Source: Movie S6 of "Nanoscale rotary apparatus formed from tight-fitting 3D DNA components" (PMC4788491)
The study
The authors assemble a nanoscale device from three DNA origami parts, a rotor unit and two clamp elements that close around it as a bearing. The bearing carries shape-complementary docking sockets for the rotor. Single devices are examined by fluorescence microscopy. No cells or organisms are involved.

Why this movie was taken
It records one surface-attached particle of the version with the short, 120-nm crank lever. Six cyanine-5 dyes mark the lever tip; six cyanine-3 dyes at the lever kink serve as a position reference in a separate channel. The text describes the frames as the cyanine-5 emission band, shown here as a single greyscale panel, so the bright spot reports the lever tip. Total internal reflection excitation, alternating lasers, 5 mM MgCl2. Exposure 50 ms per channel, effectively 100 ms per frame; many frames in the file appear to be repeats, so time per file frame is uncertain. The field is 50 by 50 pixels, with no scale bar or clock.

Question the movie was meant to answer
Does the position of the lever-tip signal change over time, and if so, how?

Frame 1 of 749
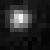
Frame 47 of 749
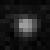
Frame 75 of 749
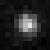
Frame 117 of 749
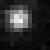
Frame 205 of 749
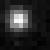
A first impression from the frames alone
The tip behaves as a clean two-place switch, with no third place seen. The sheets show the spot either at the opening place (e.g. 1, 129, 335, 556, 706) or at a second place a little over two camera pixels away (e.g. 47, 214, 321, 599, 749). The tracked notes count 21 hops and nearly equal occupancy (192 and 183 of 375 samples). Both places are reused to within about half a pixel up to the end. Inference: two docking wells of similar depth trap the rotor and thermal escape switches it. It is unexplained why only two angles are used if the bearing offers more sockets, or whether others overlap in projection.

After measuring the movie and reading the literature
DNA rotor tip hops between two docking places
The glowing tip of this tiny DNA-built rotor hops back and forth between two resting places half a turn apart, which is what the source paper shows for this same recording and explains by two docking sockets built into the housing.

What this file cannot test comes first. It has no cyanine-3 reference, no socket-free particle and no magnesium series, so the cause of the hops in this one particle rests on the paper's controls.

What is seen is clear. In 374 of 375 decoded frames the lever tip is at one of two places (192 and 182 frames), and it hops between them 21 times. Only odd frames were decoded, so this is a lower bound; the printed frame sheet shows a further brief excursion near frame 42. The places are 10.2 enlarged file pixels apart, about 2.3 camera pixels. By the scale bar of Fig. 4A this is about 235 nm, close to twice the 120-nm lever, as a half turn requires.

The single in-between frame, 53, is fitted better by both spots lit than by one spot midway, so the rotor probably moved during the exposure. No frame is dark, which argues against two blinking emitters. The average places agree within about 0.7 file pixels over thirds of the movie, though single stretches wander up to 1.7. A test for slow turning of the bearing found nothing, but planted turns show that it would miss small ones.

The interpretation, two docking wells with thermal switching, is the authors' own. The bearing has sockets on opposing faces, and switching between them needs 180 degrees. Fig. 4B and C plot this recording as two clusters and a two-level trace. Fig. S12 prints its frames, and fig. S13 shows two places in six of six further particles, some with many points in between. The question of why only two angles has an ordinary answer: two sockets were designed, and a six-socket bearing gives up to six places.

Some measurements do not fit neatly. The mean dwell, 3.4 s, exceeds the published means of 0.6-1.7 s, within their broad spread. Of two long-lever movies, S5 has two favoured places with 12% of frames between, and S4 traces a ring, which the authors attribute to deformed docking sites. The spot is 19% brighter in one place until frame 500 and 7% dimmer after it; this is unexplained, and one particle cannot settle it. Similar well depth is weakly supported by 22 dwells.

The nearest work is the source paper itself; later rotors with three and six positions are relatives. Nothing in the two-place claim is new.

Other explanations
1) Whole particle rocking between two surface contacts, about 3%. The deciding test (cyanine-3 position) cannot be run on this file. The authors call cyanine-3 an immobile reference; static variant and six-socket bearing argue against rocking. 2) Two separate blinking emitters, about 1%: 0 of 375 frames have neither place lit; the one mixed frame has ordinary total brightness. 3) More sockets overlapping in projection, about 1%: two by design, and the six-socket bearing shows more places. 4) Drift, splicing or repeats, under 1%: hops return to the same places, decoded frames differ, and fig. S12 prints the same sequence, including the early hops and the smeared frame 53.

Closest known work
Nearest: PMC4788491, the source paper (opened): same recording, same result, same explanation; nothing is left as new in the two-place claim. PMC8654862 (opened, selected passages): DNA origami camshaft with thermal jumps between three orientations 120 degrees apart; same kind of behaviour, different stator and number. PMC9300469 (opened, selected passages): DNA origami ratchet motor dwelling at six positions at equilibrium; obstacles instead of sockets. PMC11066961 (search listing only, not opened): field-switched DNA origami rotor.

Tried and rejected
Third rest place: 1 of 375 frames lies between, and it is a mix of both spots. A short-lived third place under about 0.1 s cannot be excluded. Slow turning of the whole bearing: neighbouring dwells give r = -0.07, p = 0.80, 16 pairs. On planted turns the same test is weak: simulated turns of 5 degrees SD gave r below -0.5 in 75% of runs, but turns of 2 degrees in only 37%, and turns of 5 degrees added to the real track gave a median of only -0.31. So this is inconclusive for small turns. Shared shift along the axis: r = 0.45, p = 0.08, unresolved. Two blinking emitters: 0 of 375 dark frames.

